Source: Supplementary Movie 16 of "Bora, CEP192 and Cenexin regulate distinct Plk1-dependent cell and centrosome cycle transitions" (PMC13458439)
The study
In cultured human hTERT-RPE1 cells, the authors deplete three proteins thought to activate Plk1 (Bora, Cep192 and Cenexin), singly or together, and test what each does in the cell and centrosome cycles.

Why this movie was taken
It is one of a set timing S phase after different depletions; here the cells were co-treated with siRNAs against Bora and Cenexin. They express endogenously tagged mRuby-PCNA, a replication protein that forms nuclear spots at active replication forks in S phase and is diffuse in the nucleus in G1 and G2. SPY505-DNA (DNA) and SiR-tubulin (microtubules) were also added for this type of imaging. The colour key is not given: red is probably mRuby-PCNA; blue and green are probably DNA and tubulin, but this is unsure. Single panel, one image every 10 min; the printed clock (hours:minutes) runs from 00:00 to 10:20. Scale bar 5 µm.

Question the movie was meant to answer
How does the nuclear PCNA pattern change over time in cells lacking Bora and Cenexin, and how long does S phase last?

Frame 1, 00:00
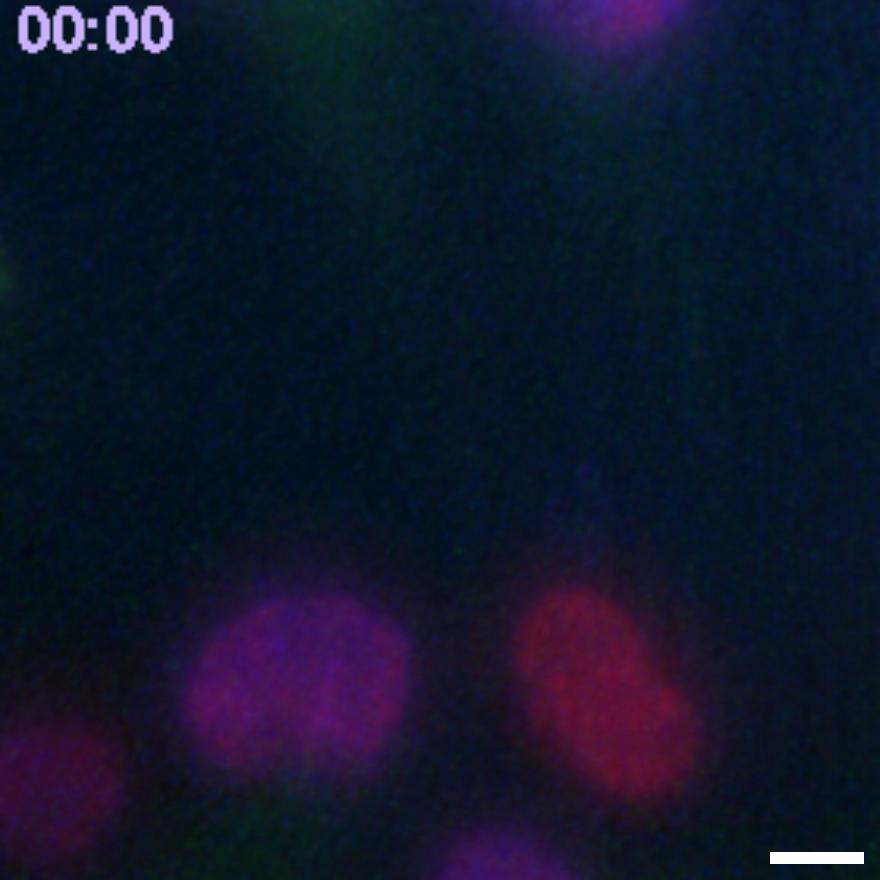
Each nucleus here belongs to an RPE1 cell treated with siRNAs against Bora and Cenexin, and its PCNA reports whether DNA is being copied. PCNA is a ring-shaped clamp loaded onto DNA at replication forks, where it holds polymerases in place. From other work, early S phase shows many fine PCNA spots, later S phase shows fewer, larger ones as heterochromatin replicates, and the spots dissolve in G2. Bora is known to help Aurora A activate Plk1 before mitosis, whereas Cenexin sits on the appendages of the mother centriole. Plk1 is best known for mitotic roles, so the experiment asks whether losing both proteins changes the course or length of S phase; the depletion itself cannot be seen here.

At the start, the two nuclei fully in view, one broad and notched and one elongated, hold smooth, diffuse mRuby-PCNA without distinct spots, so neither shows clear ongoing replication. That fits G1 or G2, which PCNA alone cannot separate, and soft focus could hide fine early foci. The elongated nucleus has more PCNA signal relative to the probable DNA dye, perhaps from differences in expression or dye uptake. Both nuclei are intact with no condensed chromosomes, so these cells are in interphase. If they are in G1, the appearance of spots will mark S-phase entry.

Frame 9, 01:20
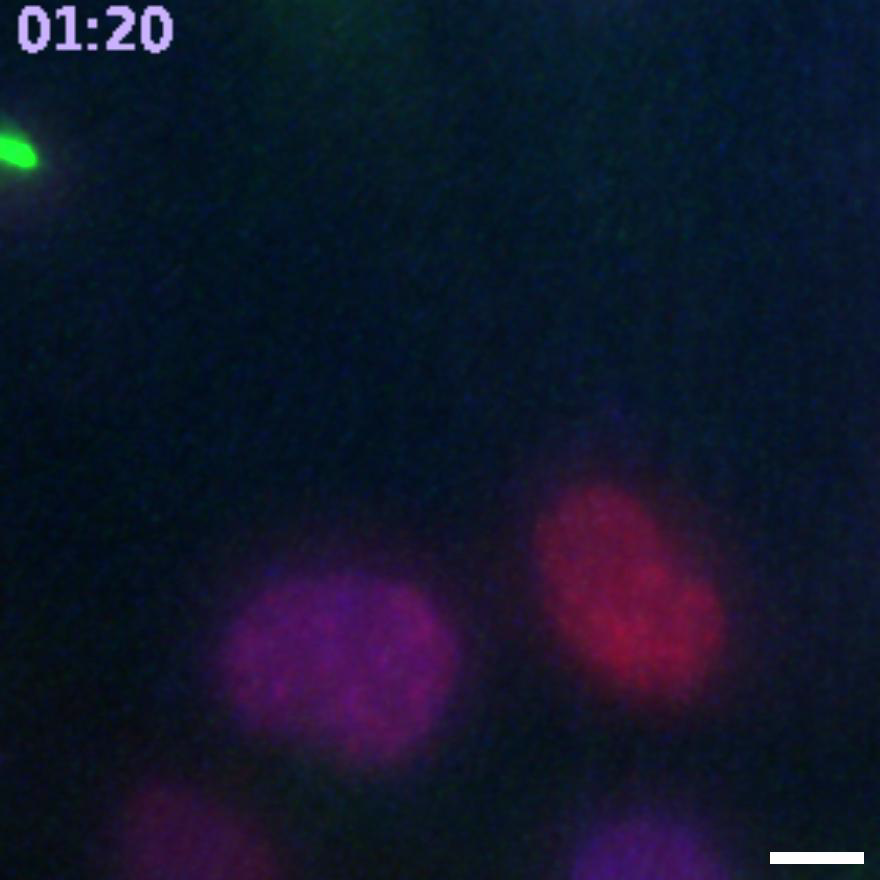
Both cells stay in interphase and are already accumulating PCNA: diffuse nuclear signal rises steadily, by about 14% in the elongated nucleus and 9% in the broad one since 00:00, while the neighbour's nucleus at the edge does not brighten. In other RPE1 cells with endogenously tagged mRuby-PCNA, the level is low in G1 and its rise marks the start of S phase [PMC5464964]. Both cells may therefore be at the G1/S boundary or in early S phase, although a rise without clear foci cannot fix the moment of entry. In the elongated nucleus, a subtle brighter patch with faint grains appears on one side from about 00:30, and the broad nucleus shows weak graininess by 01:20. Early foci are small and numerous, so this could be the first forks, but slight changes in focus or nuclear tilt could give the same texture.

The cells are also migrating: the elongated nucleus travels about 5 µm, mostly in the first 30 to 40 minutes, while its neighbours move in other directions, so stage drift alone is not the cause. The broad nucleus loses much of its notch, probably as cytoskeletal forces reshape it. At the edge, an intense rod-like object comes in and out of view; it may be a tubulin-rich midbody, but debris is equally possible.

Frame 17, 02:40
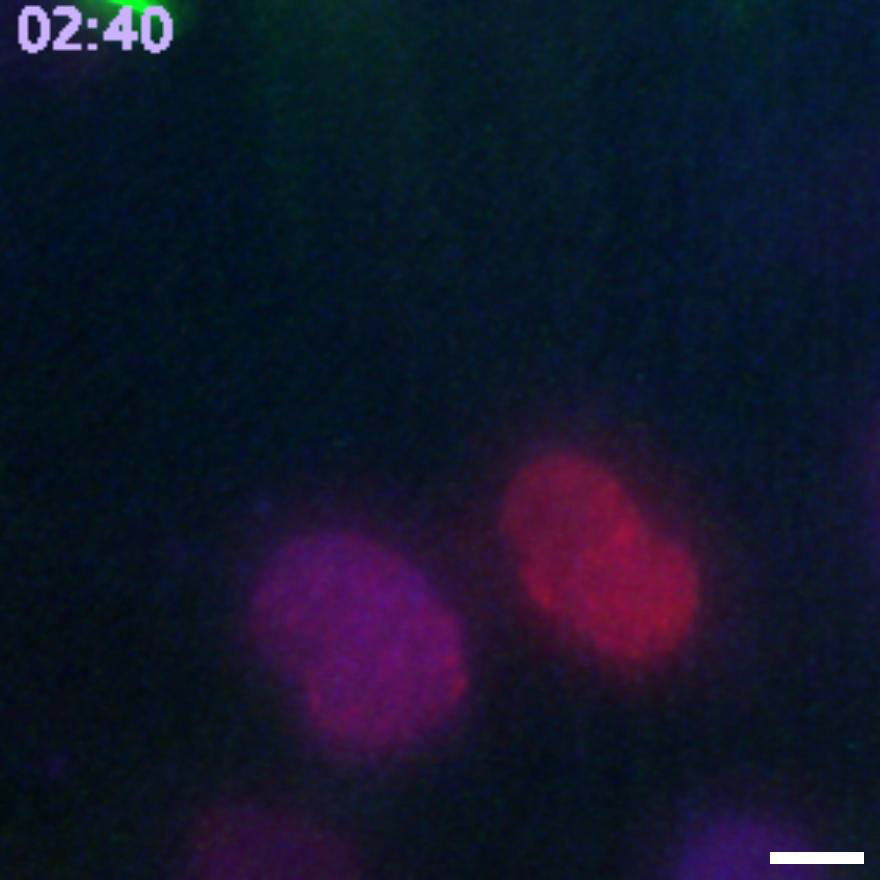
Neither nucleus shows an established replication pattern yet, but both keep accumulating PCNA, by a further 14% in the elongated nucleus and 11% in the broad one, which continues to favour the G1/S boundary or early S phase. PCNA stays mostly diffuse, with weak, changeable texture. In the elongated nucleus, a few brighter grains stand out around 02:00, but by 02:40 the stronger signal lies along its waist and edges. The broad nucleus looks smoother inside, with only a few faint points near its rim. Sparse early foci remain possible, but nuclear folding or focus could explain these changes, so the graininess noted at 01:20 is not firm evidence of replication by itself.

The cells keep migrating and reshaping their nuclei. The elongated nucleus narrows at its middle, the broad one regains a notch, and the gap between them shrinks, while the lower neighbours move several micrometres in another direction.

The intense rod, about 5 µm long, bends and turns as it leaves the field. If it is tubulin, this suits a midbody or its remnant being pulled by moving cells, though debris cannot be excluded.

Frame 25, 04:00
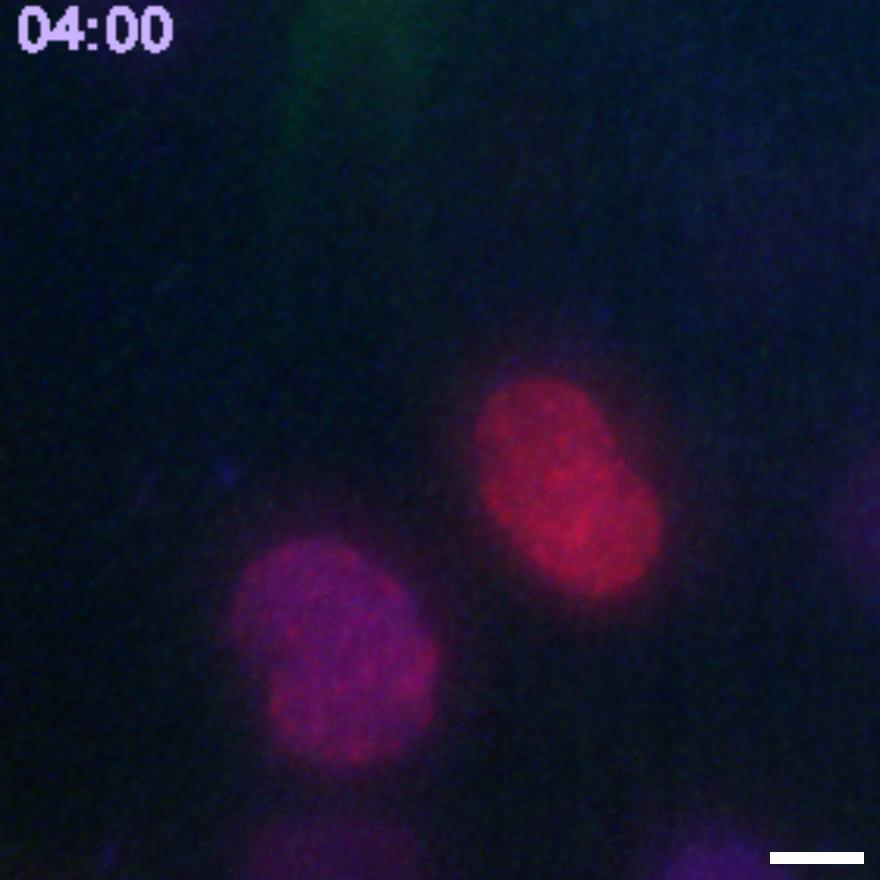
PCNA is still mostly diffuse in both nuclei, but a fine grain now recurs from one image to the next, so sparse early replication foci are somewhat more plausible than at 02:40. The elongated nucleus shows faint grains from about 03:10, though their positions vary, and its diffuse PCNA climbs another 10%, to about 1.4 times its level at 00:00. In the broad nucleus, where PCNA rises more slowly, small PCNA-rich points become a little clearer by 03:50 to 04:00, mainly along its rim and in the lobe below its notch. These may be clamps loading at early forks, and the growing PCNA pool fits that, but the points remain weak and a shift in focus could sharpen normal chromatin texture. The pattern is not yet clear enough to time S-phase entry.

Migration continues unevenly. The elongated nucleus travels about 4 µm, mostly before 03:30, then nearly stops, while the broad one moves little, reopening the gap between them. The elongated nucleus's waist smooths out around 03:10 to 03:20 and then returns, and the broad nucleus's notch deepens, probably through changing cytoskeletal forces. Neither nucleus condenses its chromosomes.

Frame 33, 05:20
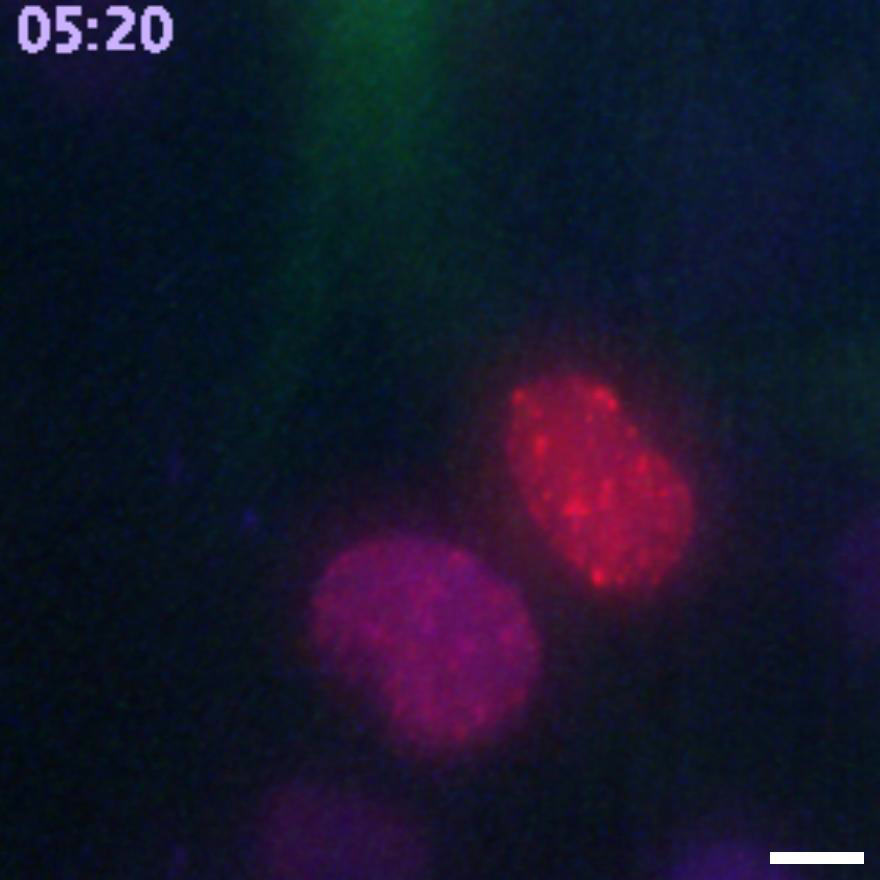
The elongated nucleus is now clearly replicating its DNA. PCNA gathers along its rim from about 04:40 to 04:50, then by 05:10 to 05:20 forms distinct foci at the edge and inside, many persisting between images. This is more than a focus change, because the spots strengthen while the PCNA between them stays diffuse.

Relatively few, coarse, often peripheral foci suit mid-to-late S phase better than its start, as clustered forks copy heterochromatin near the nuclear envelope. The diffuse PCNA has also climbed without a break to about 1.6 times its level at 00:00, as it does through S phase in other RPE1 cells [PMC5464964]. The faint grain in earlier notes was therefore probably early S phase with poorly resolved foci, so 04:50 likely marks a change of replication pattern rather than S-phase entry. Abrupt entry remains possible.

The broad nucleus also keeps gaining PCNA but shows only weak grains, so the two cells are out of step. It moves about 5 µm, mostly after 04:40, nearly closing the gap. A blurred, probably tubulin-rich structure brightens and extends into the field, perhaps a neighbouring cell's process.

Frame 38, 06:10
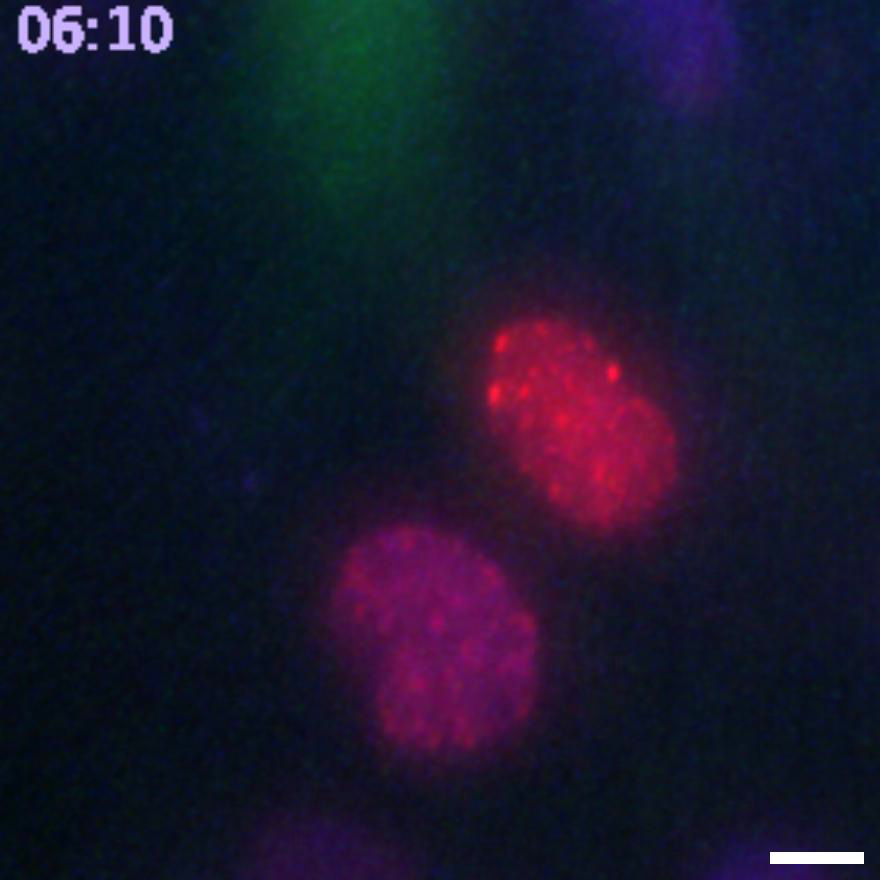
The elongated nucleus is still replicating, probably moving through late S phase. PCNA keeps forming distinct foci, and those inside and at the rim change in number and brightness between images, as expected when clusters of forks finish one stretch of chromatin and others fire. Many foci are spread through the nucleus until about 06:00. By 06:10 the strongest are a few compact spots near the edge of one half, two close together and one at the waist, while the other half looks smoother. This may mean that fewer, late-replicating heterochromatin domains remain, but a tilt of the nucleus could also hide foci, so S phase has not visibly ended.

The broad nucleus now shows more numerous fine grains, inside and along its rim, clearest at 06:00 to 06:10. This strengthens the case for early S phase, though they remain weak. The elongated nucleus moves steadily about 3 µm away from it, reopening the gap, and a neighbour's nucleus enters the field from 06:00.

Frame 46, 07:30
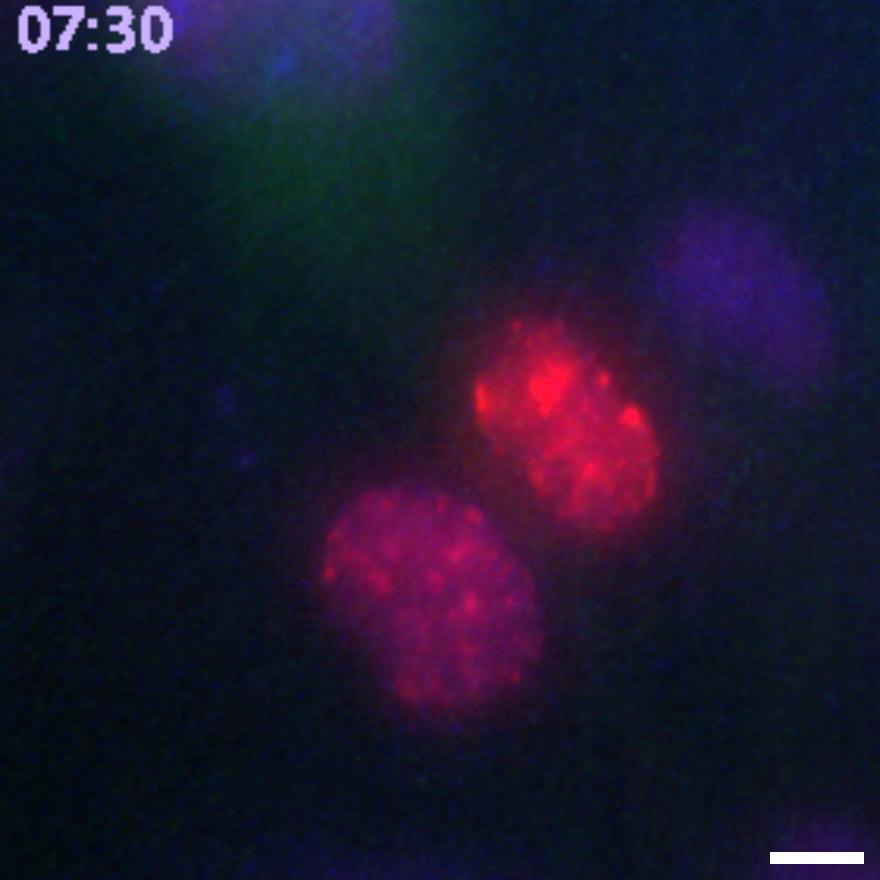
The elongated nucleus moves deeper into late S phase, its PCNA concentrating into fewer, larger sites. Foci inside one half brighten from about 06:40 and by 07:20 to 07:30 form an irregular patch roughly 2–3 µm across, while compact spots persist or strengthen along the rim. Many forks are probably working close together in late-replicating heterochromatin, perhaps around a nucleolus, though nucleoli are not marked. Because the patch builds over successive images, a focus shift alone is unlikely. The smoother half at 06:10 was not an end to replication there, as foci reappear in it by 06:40.

The broad nucleus is now convincingly in S phase too. Its weak grains become distinct foci from about 06:50 to 07:00, and by 07:30 several are coarser, both inside and at the rim. It resembles the elongated nucleus at about 05:20, suggesting a lag of roughly two hours, but its S-phase entry remains untimed. Its notch softens around 07:00 but shows again by 07:30, and the nucleus moves about 2 µm toward its neighbour.

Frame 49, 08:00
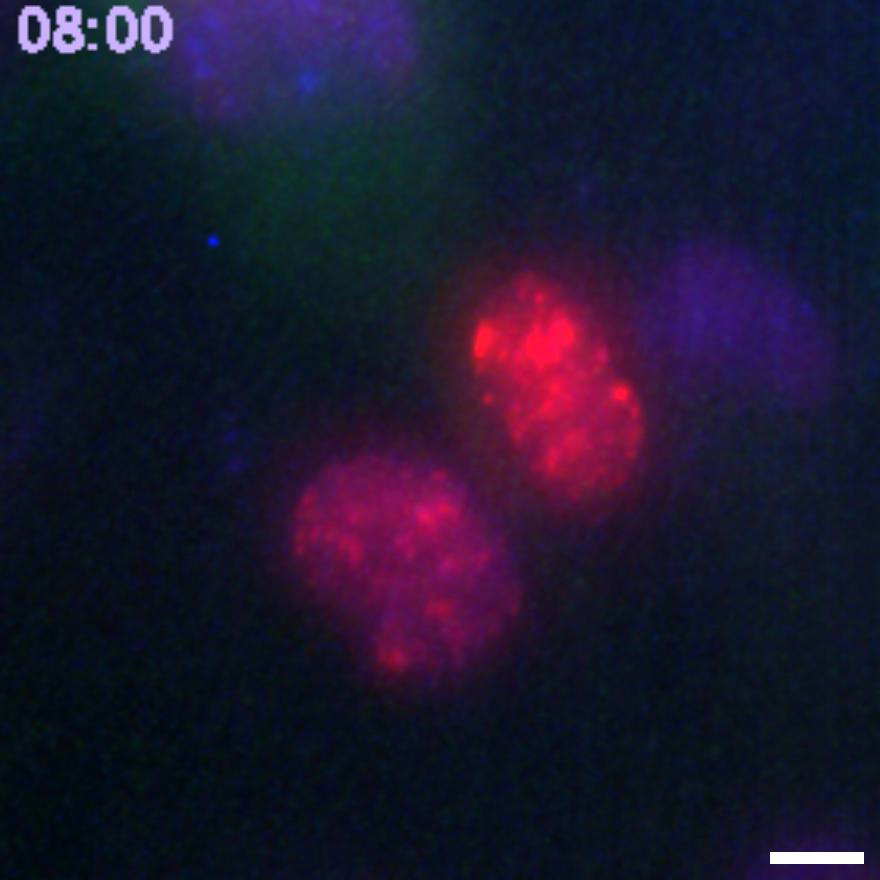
The elongated nucleus is still in late S phase and has not begun to dissolve its replication sites. Its large interior PCNA patch persists in every image and by 08:00 spreads into a lobed cluster about 3 µm across, while the focus on the nearby rim enlarges and the one on the opposite rim remains. Forks are probably spreading into adjoining compact chromatin as earlier ones finish. Besides perinucleolar heterochromatin, the patch could be the inactive X, since RPE1 cells are female and other work shows that chromosome replicating as a block, but no marker here tests this.

The broad nucleus advances along the same path. Its scattered foci give way to fewer, coarser clusters, notably on the side facing its neighbour from 07:50 and in the lobe below its returning notch at 08:00, which suits mid-to-late S phase.

Both nuclei move about 2 µm together while the adjacent neighbour moves the opposite way, so the cells are migrating. Neither S phase has ended.

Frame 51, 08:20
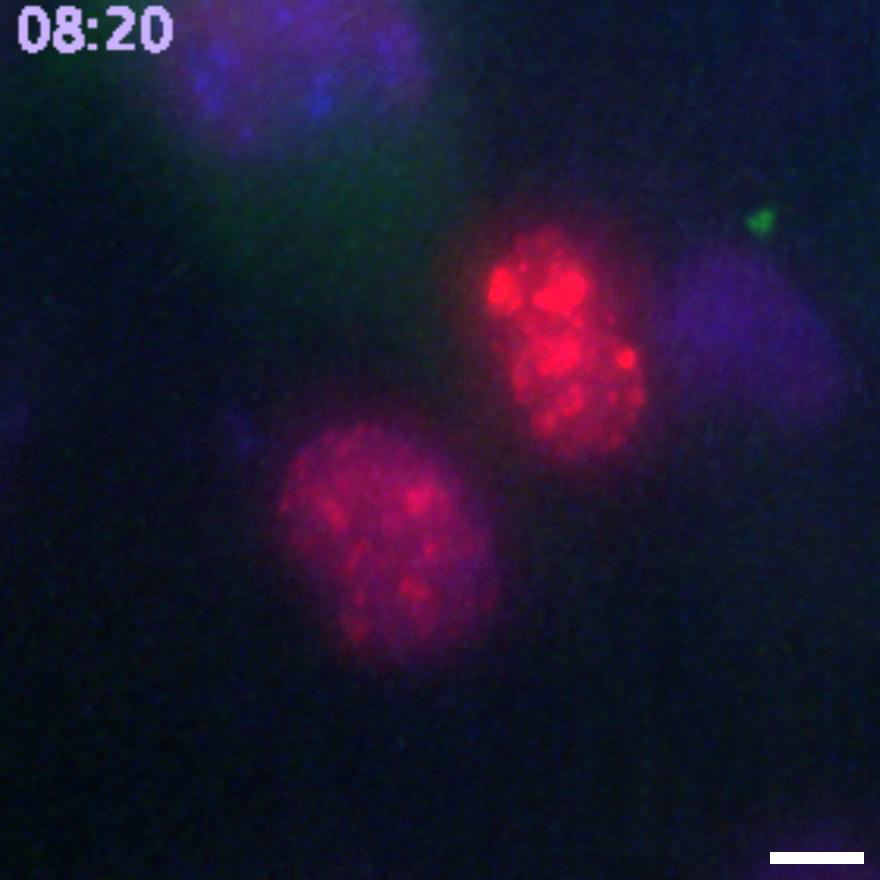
The elongated nucleus goes further into late S phase, with forks now gathered in several large domains rather than one dominant patch. A compact PCNA focus appears near its waist at 08:10 and by 08:20 has grown into a cluster about 2 µm across, while a looser one sharpens in the half beyond it. The original patch becomes denser and smoother in outline without clearly expanding, the nearby rim focus thickens, and a small rim point fades. Separate heterochromatin blocks are probably replicating together, so the inactive X could account for at most one of these domains. PCNA shows no general return to a diffuse pattern, so S phase continues.

The broad nucleus still trails it. Its cluster facing the neighbour tightens into one compact focus, while the spot below the notch weakens by 08:20, as expected if some domains finish while others continue, though nuclear tilt could contribute.

Both nuclei keep migrating roughly 1.5–2.5 µm in a similar direction, and the elongated one narrows again at its waist.

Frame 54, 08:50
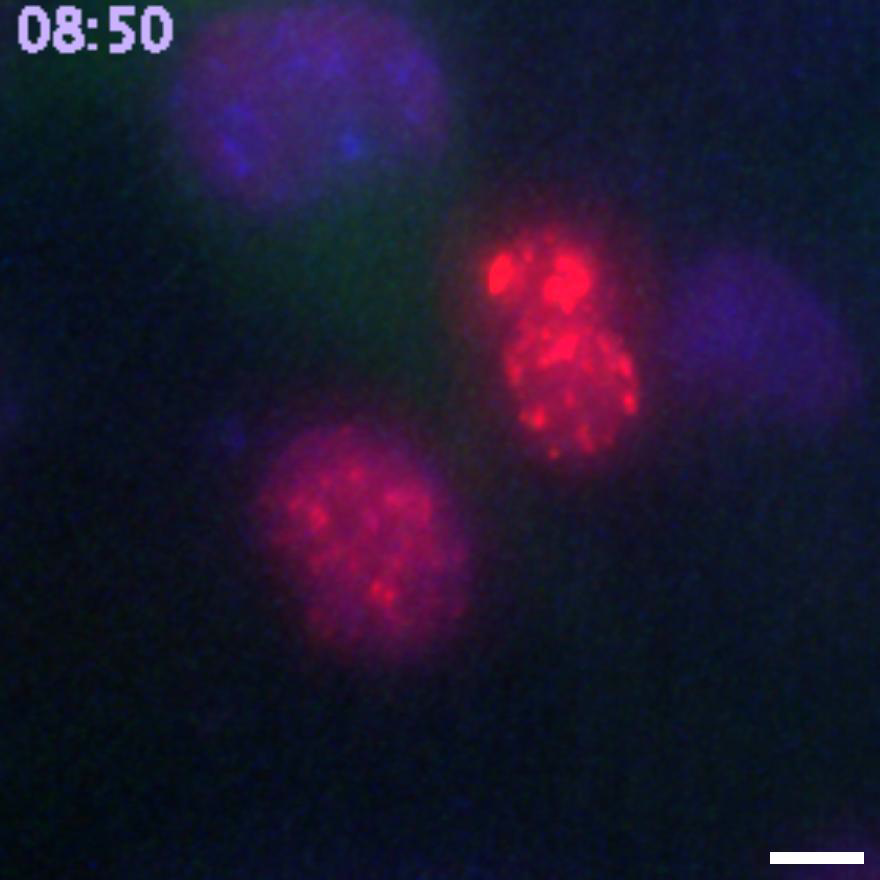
The elongated nucleus remains in late S phase, but its two halves now differ. In one, forks stay concentrated in the same two large domains, which keep about the same size; their PCNA is at the top of the display range, so a change in its amount could not be seen. In the other, the compact rim focus enlarges by 08:30, then shrinks and gives way to several small points along the rim by 08:50, while the looser interior cluster breaks up into separate foci. Forks have probably finished some heterochromatin there and moved on to smaller blocks at the nuclear envelope, although sharper focus could add to the number of points. The distinct pattern has lasted about four hours since 04:50, a lower limit for S phase in this cell.

The broad nucleus also shifts its replication sites. The focus facing its neighbour loosens and fades, the one on the opposite side strengthens by 08:40 to 08:50, and the one near the former notch persists as a tight pair. Its outline rounds as it moves about 1 µm away, while the elongated nucleus pinches further at its waist, probably under cytoskeletal forces rather than through division, since no chromosomes condense.

